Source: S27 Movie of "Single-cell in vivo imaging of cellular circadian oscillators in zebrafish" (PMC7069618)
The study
The authors made a transgenic zebrafish, Tg(nr1d1:VNP), in which the promoter of the clock gene nr1d1 drives a destabilised, nuclear Venus fluorescent protein. They image single cells in living larvae to study the cellular clock during development and under different lighting.

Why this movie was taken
This larva (LD_DD fish 2) was raised in 12 h light/12 h dark from 0 to 5.5 dpf (days postfertilisation), then moved to constant darkness; sibling movies show fish kept in light-dark. Green is the nr1d1 reporter. Two-photon image stacks of the pineal gland, dorsal view; larvae were anesthetised and embedded for each session and free-moving between. Four panels, left to right: 6.0, 6.5, 7.0 and 7.5 dpf, 12 h apart (whole days nominally dawn, half days dusk). Stacks were computationally aligned, which probably explains the tilted black borders. The 44 frames appear to step through depth, not time; depth direction, z-step and scale are not given.

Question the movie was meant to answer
How does reporter signal in pineal cells compare between the four time points after transfer to darkness?

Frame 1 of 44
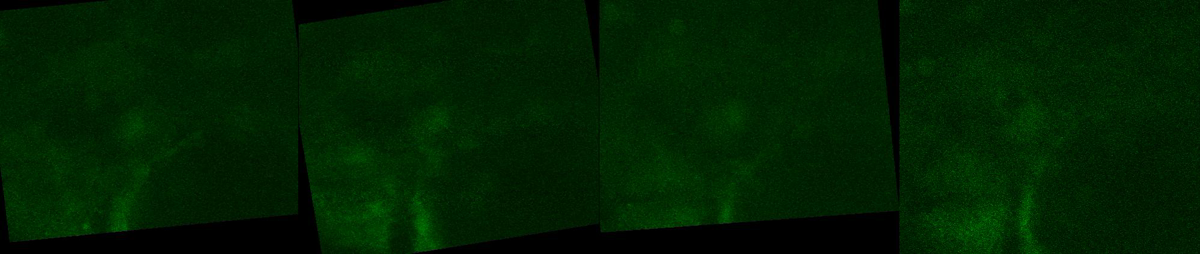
The pineal of a zebrafish larva is a small, directly light-sensitive organ on the roof of the forebrain. It contains rod- and cone-like photoreceptors, projection neurons and supporting cells, and its photoreceptors run a clock that times nightly melatonin release. In that clock, CLOCK:BMAL complexes drive repressors of their own activity, including Per and Cry proteins, and also drive nr1d1, whose product (Rev-erb alpha) represses bmal1. Because the Venus reporter is destabilised and sent to the nucleus, each nucleus should roughly report recent nr1d1 promoter activity, with some lag, rather than accumulated history. Light normally resets this clock. Comparing the same larva at dawn and dusk over two days in darkness therefore asks whether the rhythm continues without that cue, and whether cells stay in step.

At this first depth, no cell shows a distinct reporter-filled nucleus at any of the four ages. The tissue gives only weak, diffuse signal, with a curved band and hazy patches recurring at all four time points. These are probably autofluorescent or out-of-focus tissue at the edge of the stack, since the reporter should be compact and nuclear. The slightly stronger haze at 6.5 and 7.5 dpf is therefore not yet evidence of a dusk increase; the clock's state has to be read from resolved nuclei deeper in the stack.

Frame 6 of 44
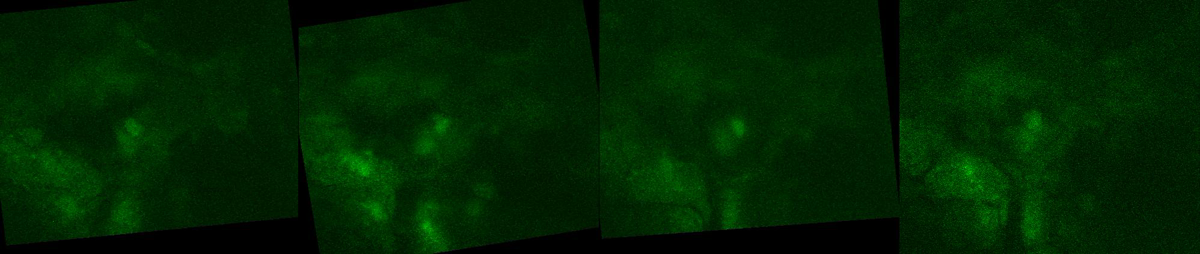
As the focal plane steps through the tissue, the first candidate reporter-positive cells come into focus, although the bulk of the pineal's clock cells has not. The central haze at each age sharpens into a small pair of spots, one brighter than its neighbour. Because the pair recurs in the same place over 36 hours, it is probably the same cells or structure found again in each session. It is compact enough to be nuclei, but this cannot be confirmed yet.

Beside it, larger grainy patches separated by dark seams look more like broad, flat covering cells than pineal nuclei, probably skin. They may be autofluorescent, though zebrafish peripheral tissues also have clocks, so weak nr1d1 promoter activity there is possible.

The patches look brighter at the two dusks, 6.5 and 7.5 dpf, but the spot pair remains visible at both dawns and follows no clear dawn-dusk pattern. Small differences in depth between sessions could explain such modest contrasts, so rhythmicity in darkness is still undecided.

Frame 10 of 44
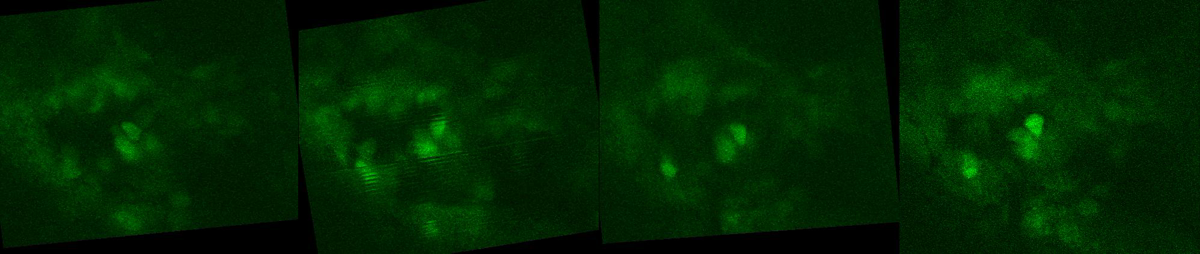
Individual reporter-positive cells now separate from the haze as the focus descends below the covering tissue. The central spots sharpen at all four ages into a tight cluster of compact, rounded bodies of unequal brightness, now convincingly nuclear in form. Neighbouring cells therefore seem to hold different reporter levels, perhaps reflecting cell type, maturity or clock phase, though unequal depth would contribute.

The broad patches fade here, which supports a superficial, skin-like layer. A compact body sharpens where they were at 6.5, 7.0 and 7.5 dpf, so some of the patch brightness noted earlier probably came from this deeper cell. At 6.0 dpf only weak signal lies there. Strong signal at one dawn but not the other fits no simple dawn-dusk rhythm; the cell may have raised expression with age, or been sampled off-centre.

Dim, nucleus-sized bodies also begin to outline a dark space, perhaps the pineal lumen. Motion stripes at 6.5 dpf make its brightness here unreliable.

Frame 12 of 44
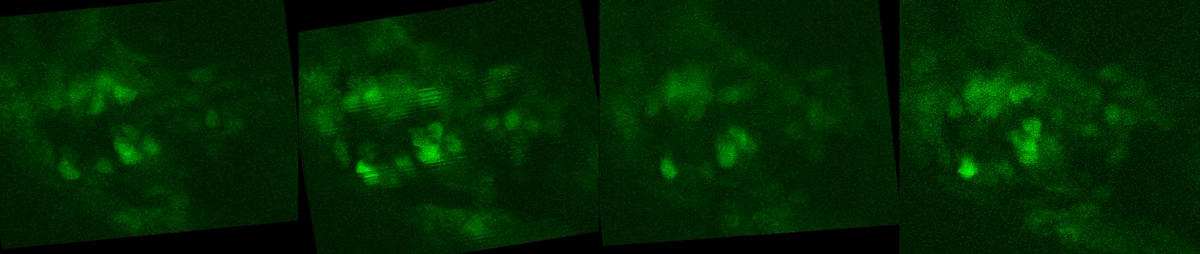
A ring of nr1d1-expressing cells is now in focus around the dark space, strengthening the idea of pineal cells around a lumen, though the space could also hold cells with little reporter. At 6.0, 6.5 and 7.5 dpf, separate nuclei emerge from the haze along its edge, and the central cluster resolves into several unequal nuclei. A looser group of dim nuclei also appears beyond the cluster, away from the space, hinting at a second population with weaker promoter activity.

The solitary cell across from the cluster needs correcting: its counterpart at 6.0 dpf sharpens only at this depth, so its apparent absence came mostly from focal offset. It now appears brighter at both dusks than at either dawn, which would suit a rhythm persisting in darkness. Yet 7.0 dpf also shows fewer resolved nuclei, so offset or session-wide brightness could mimic this, and motion stripes still distort 6.5 dpf.

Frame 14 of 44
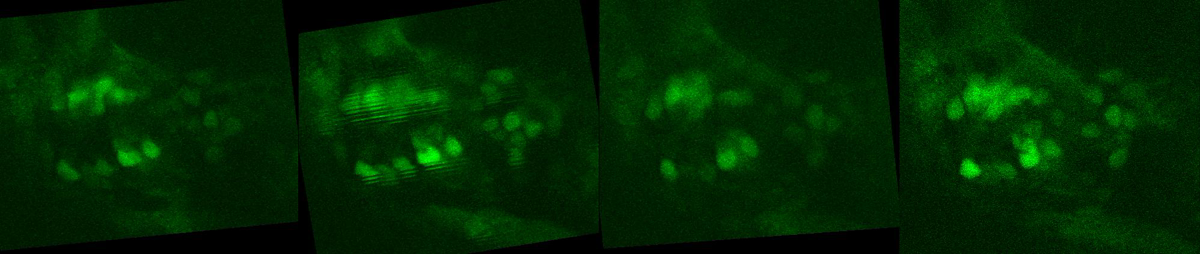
The outlying group noted earlier now resolves as true nr1d1-expressing cells: a loose constellation of separate, rounded nuclei found in much the same arrangement at all four ages. So these cells can be followed individually across sessions, and they carry more reporter at both dusks than at either dawn. The fall at 7.0 dpf argues against a simple rise with age and fits a clock that keeps cycling in darkness. At 6.0 dpf they are faint while the ring around the dark space is fairly bright, so a uniform session difference is unlikely to explain everything; cell groups may differ in amplitude or phase. Residual focus differences still matter.

Along the ring, a row of dimmer nuclei now links the solitary cell to the central cluster, whose upper members fade as lower ones sharpen. Bright cells thus sit beside weak ones within one session, and the solitary cell keeps its dusk excess. Motion stripes make the opposite side of the ring unreliable at 6.5 dpf.

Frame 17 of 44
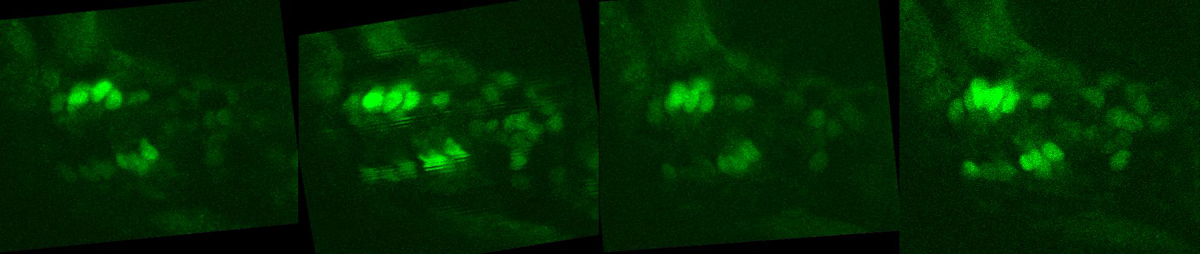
The pineal cells on the far side of the dark space prove to be among the strongest nr1d1 expressers at this depth. The hazy mass there separates into oval nuclei packed side by side, most clearly as three neighbours at 6.5 dpf, where the stripes have now largely cleared. This close row facing the space would suit an epithelium around a lumen, perhaps of photoreceptors, though the reporter cannot identify cell type.

These cells are strongest at the two dusks and weakest at 7.0 dpf, but already bright at 6.0 dpf, when the outlying cells are very faint. The outlying group, now showing more members, keeps its dusk excess. Both groups therefore fit continued cycling in darkness, but probably differ in baseline, amplitude or phase; near-saturated nuclei may hide part of the bright row's rise.

The solitary cell and its dim row fade at all four ages as focus moves past them, so that fading is not a drop in promoter activity.

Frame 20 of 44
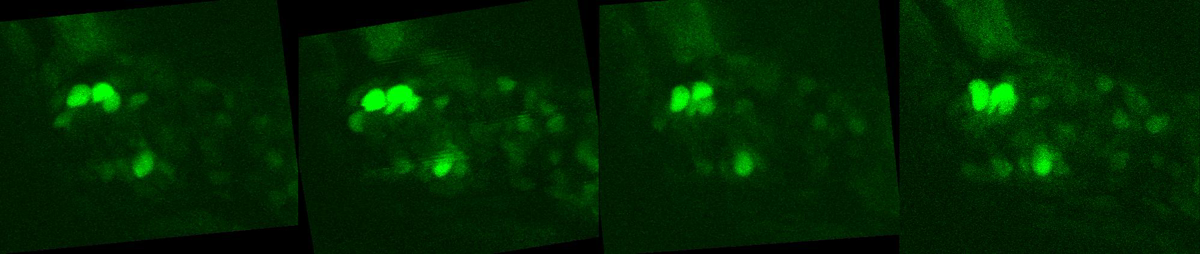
The strongest nr1d1 expressers hold so much reporter at both subjective dawns that they never approach an off state, but how far they swing cannot be read here. Deeper in the bright row, the nuclei sharpen into two or three intense bodies at every age. Their cores are at or near the display ceiling in all four sessions, so the 7.0 dpf row looks closer to the others mainly because the brighter rows cannot rise further. Taken with its dimmer surroundings, the row still carries about a third more signal at each dusk than at the preceding dawn.

The central cluster gives way to one dominant nucleus, probably the same cell at all four ages. At this depth it is dimmer at both dawns than at either dusk, with 7.0 dpf only slightly below 6.0 dpf, although stripes still cut it at 6.5 dpf. A strong expresser therefore seems to cycle too.

The outlying cells thin out as the focus passes them, yet the group keeps roughly twice as much signal at the dusks. Their relative swing looks larger than that of the row, perhaps reflecting cell type or maturity, but clipping exaggerates the contrast.

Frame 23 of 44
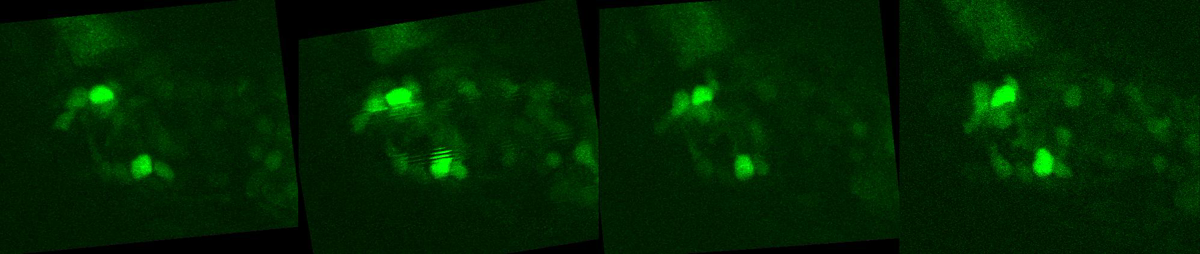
The pineal's two strongest nr1d1-expressing sites each narrow to essentially one intense nucleus as the focus descends. In the bright row, one neighbour fades gradually at every age while the other stays intense; this is the focal plane leaving the first cell, not its promoter shutting down. Across the dark space, the dominant nucleus is now compact at all four ages, flanked by much dimmer cells. It is weakest at 7.0 dpf, although it reaches focus at nearly the same depth in every session, so a focal mismatch explains that dip less well, and the rise by 7.5 dpf fits continued cycling in darkness. The 7.5 dpf image is grainier, but its empty background is no brighter, and the nucleus is near the display ceiling at both dusks, so the true rise is probably understated.

Dim, tapering bodies and faint strands now border the dark space, most clearly at 6.0 and 7.5 dpf. They are probably elongated cells, with some reporter or autofluorescence outside the nucleus, which would suit lumen-facing photoreceptors or supporting cells. The few outlying cells still in focus remain clearest at the dusks.

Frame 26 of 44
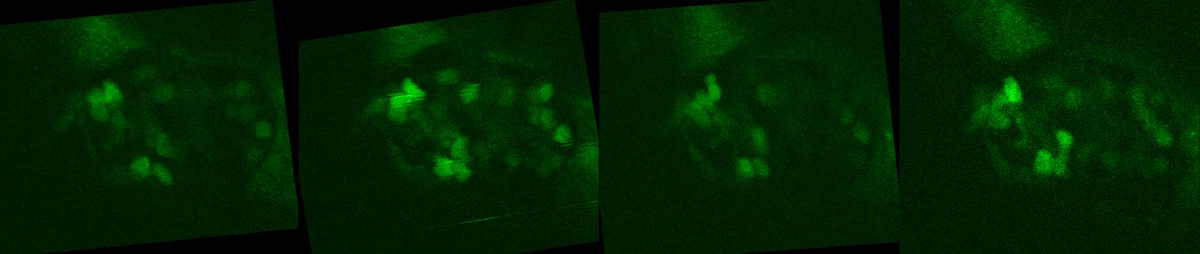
A deeper tier of nr1d1-expressing cells now comes into focus, with reporter levels mostly below saturation, so the dawn-dusk comparison is more informative here than in the intense nuclei above. In the bright row, the dominant nucleus fades out of focus at all four ages while its neighbours sharpen. Across the dark space, the strong cell dims and a third cell joins the pair beside it, extending the ring.

This third cell carries clearly more reporter at both dusks than at either dawn, with 7.0 dpf close to 6.0 dpf. The outlying group, which seemed to be ending, has a second layer: it is brightest at 6.5 dpf, clear at 7.5 dpf and weakest at 7.0 dpf. The broad hazy tissue beside the pineal is no brighter at either dusk than at 6.0 dpf, and only about a tenth brighter at 7.5 than at 7.0 dpf, whereas the outlying group roughly doubles at each dusk. A session-wide gain therefore cannot explain either rise at this depth. Continued cycling in darkness remains the likelier reading, with amplitude differing between cells.

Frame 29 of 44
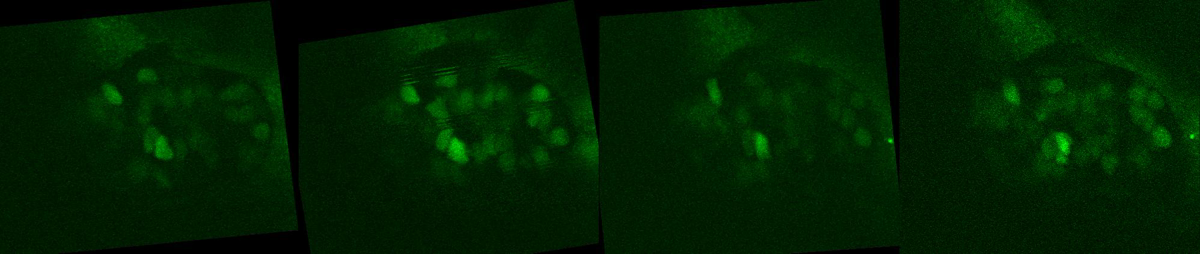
The outlying cells and the ring of strong expressers now look like parts of one nr1d1-expressing organ, which weakens my earlier idea of a separate second population. Dim, rounded nuclei fill the gap between them, and together they form a larger oval around a darker centre with a dark margin, clearest at 6.5 and 7.5 dpf. This would suit a pineal vesicle with cells around a lumen.

The third cell becomes the strongest at every age as the pair beside it leaves focus. It is bright at both dawns, yet it sharpens at almost the same depth in all four sessions and still holds roughly 1.4 to 1.5 times as much reporter at each dusk as at the preceding dawn, so its dusk excess is not a depth effect.

The newly resolved dim cells nearly double at each dusk. They are faint at 6.0 dpf and slightly fainter at 7.0 dpf, but the non-nuclear tissue beside the organ is also dimmer in that session, so this last small drop need not be the clock. The pattern fits cycling in darkness, with a higher baseline and a smaller relative swing in a few bright cells.

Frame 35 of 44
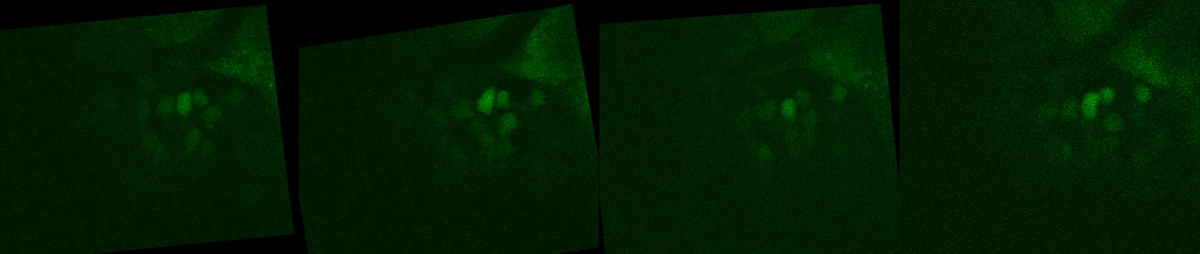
The nr1d1-expressing organ tapers to a small knot of cells, probably the base of the pineal vesicle, since the skin-like layer came first. Nuclei first fill in around the dark centre, then the outlying cells and the former strongest cell leave focus at all four ages, leaving roughly eight to ten nuclei around a much smaller gap. That would suit a closed vesicle whose lumen narrows with depth, although a nuclear reporter cannot show whether the centre is empty or filled with cell processes.

A deeper pair of neighbours, one consistently brighter than the other, now dominates every session. Both look below saturation and carry more reporter at the two dusks, with the dimmer partner weakest at 7.0 dpf. The brighter one stays clear at both dawns, again suggesting cycling on a raised baseline.

The broad, non-nuclear tissue beside the pineal is a useful check: it is about a quarter brighter at 6.5 than at 6.0 dpf, while both cells rise by nearly half, so the first dusk rise is probably partly real promoter activity. The tissue is also fainter at 7.0 dpf, so part of that trough may be session-wide.

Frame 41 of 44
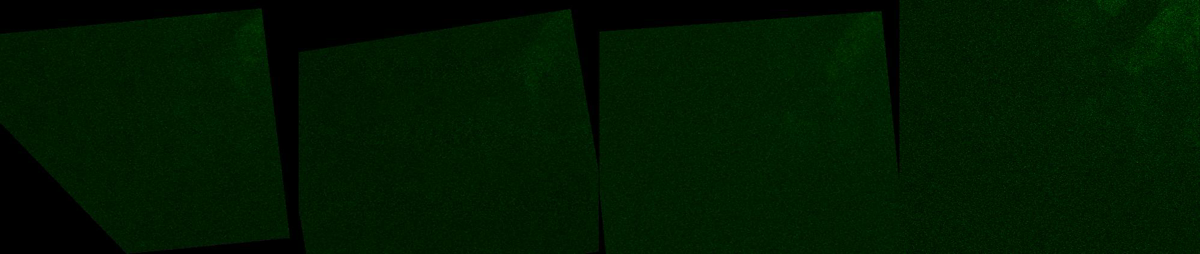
The focus leaves the deepest visible nr1d1-expressing cells, so the fading here marks the lower limit of detectable reporter and not a clock switching off. The bright pair and the small group around it dim together over a few planes, leaving faint traces and then no clear nuclei at any age. Neighbouring non-nuclear tissue also dims, so light loss with depth may contribute, and weak deeper cells cannot be excluded.

Because the pair disappears at nearly the same depth in all four sessions, a large focal mismatch is unlikely here. Its dusk excess lasts while the nuclei are well focused, but in the last planes the 7.0 dpf nucleus is about as clear as its 6.5 dpf counterpart, so a small offset remains possible. The non-nuclear tissue at this depth is somewhat brighter at both dusks than at the preceding dawns, so neither rise is free of session effects. The brighter partner's second rise is little larger than the tissue's change, whereas the dimmer partner's is clearly larger, so the dimmer cell is the better evidence for continued cycling in darkness here.

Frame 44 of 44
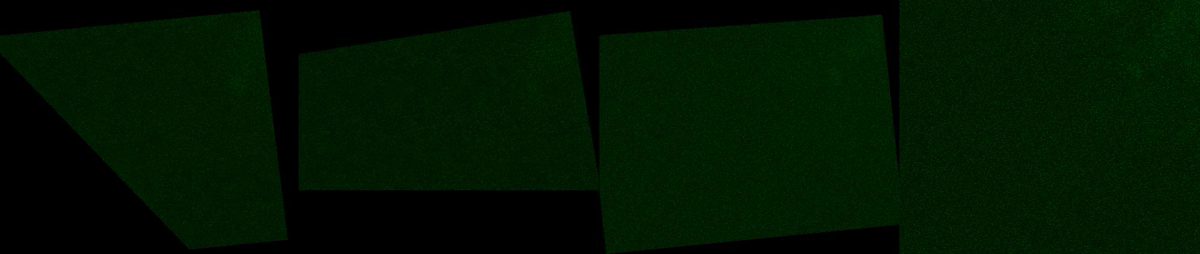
No nr1d1-expressing nucleus can be resolved at any of the four ages, so these last planes lie below the detectable part of the pineal and say nothing new about its clock. Only the non-nuclear tissue beside it remained, and it fades almost to background in every session, as expected when focus leaves it or light is lost with depth. Its last traces are about equally faint at all four ages, so the end of the stack offers no further test of session brightness or depth.

Across the stack, most pineal nuclei that could be followed carried more reporter at each dusk than at the dawns on either side of it. The strongest cells stayed bright throughout; those below saturation also rose at the dusks, though often by a smaller factor. Non-nuclear tissue varied too, but generally less than the weaker cells. This fits a clock continuing in darkness on cell-specific baselines, but four time points in one fish cannot establish period, phase or synchrony.

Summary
The pineal clock of this larva probably kept cycling in constant darkness. CLOCK:BMAL complexes drive nr1d1, whose product represses bmal1; the destabilised nuclear Venus reports recent nr1d1 promoter activity, with a lag. The stack descends through one organ sampled at 6.0, 6.5, 7.0 and 7.5 dpf, so appearance and fading between frames is depth, not time. Below a probable skin layer, nr1d1-expressing cells surround a dark space, perhaps the lumen, then narrow to a small knot and vanish. In the S4 movie of this study, aanat2-labelled membranes occupy much of the space between reporter nuclei, so a centre dark to a nuclear reporter need not be empty.

Much the same arrangement of nuclei recurs over 36 hours, at nearly the same depths. Among 24 unsaturated nuclei matched across all four sessions, median reporter rose about 1.7-fold from 6.0 to 6.5 dpf, fell by about half by 7.0 dpf and rose about 1.7-fold again by 7.5 dpf. Since 6.0 dpf follows what would have been a normal night, the rise to 6.5 dpf is the first across a missing day, so it did not need that day's light.

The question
Partly answered. In 22 of the 24 nuclei, both subjective dusks exceed both subjective dawns. Outlying cells show this at frames 14 and 20, and the larger ring at frame 29. The strongest cells stay bright at every time point, but they are not flat: the dominant nucleus at frame 20 and the bright third cell at frame 29 also rise at both dusks. Nuclei at the display ceiling hide the size of any swing in the bright row.

Neither rise is clearly better supported. Non-nuclear tissue beside the pineal changed by about 0.8- to 1.6-fold at the first dusk and 1.1- to 1.5-fold at the second, depending on place and depth, whereas the outlying cells roughly doubled at both. The 7.5 dpf session is noisier, but its empty background is not brighter. Session effects may therefore contribute, especially in the deepest cells, and motion stripes affect 6.5 dpf.

A sibling with the same lighting history (S26) repeats the first rise clearly but the second only weakly. A larva kept in light-dark (S23) also rises to 6.5 dpf, so that rise is not specific to darkness; its sessions differ in black level, which limits comparison. Period, phase, synchrony and any loss of amplitude in darkness remain open.

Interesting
First, a few cells stay intense at every time point beside much weaker neighbours (frames 20 and 29). They may be a cell type with high basal nr1d1 transcription. I am confident of the difference, not its cause; photoreceptor and projection-neuron markers, with imaging below saturation, would test it.

Second, weaker cells tend to have larger relative swings: about twofold in the dimmest third of unsaturated nuclei against about 1.5-fold in the brightest third, with the outlying side swinging more (frames 14 and 20). This could reflect regional differences in cell type or maturity. Confidence is moderate in this fish and low beyond it; mapping mean level and amplitude in several fish would test it.

Third, at frame 29 the weaker cells are slightly fainter at 7.0 than at 6.0 dpf, whereas the outlying cells at frame 20 are equal. Non-nuclear tissue near the deeper cells falls by a similar or larger fraction, so session brightness is the simpler explanation, though declining mean expression or phase drift is possible. Confidence in a clock effect is low; a constitutive nuclear reference and denser sampling would separate them.

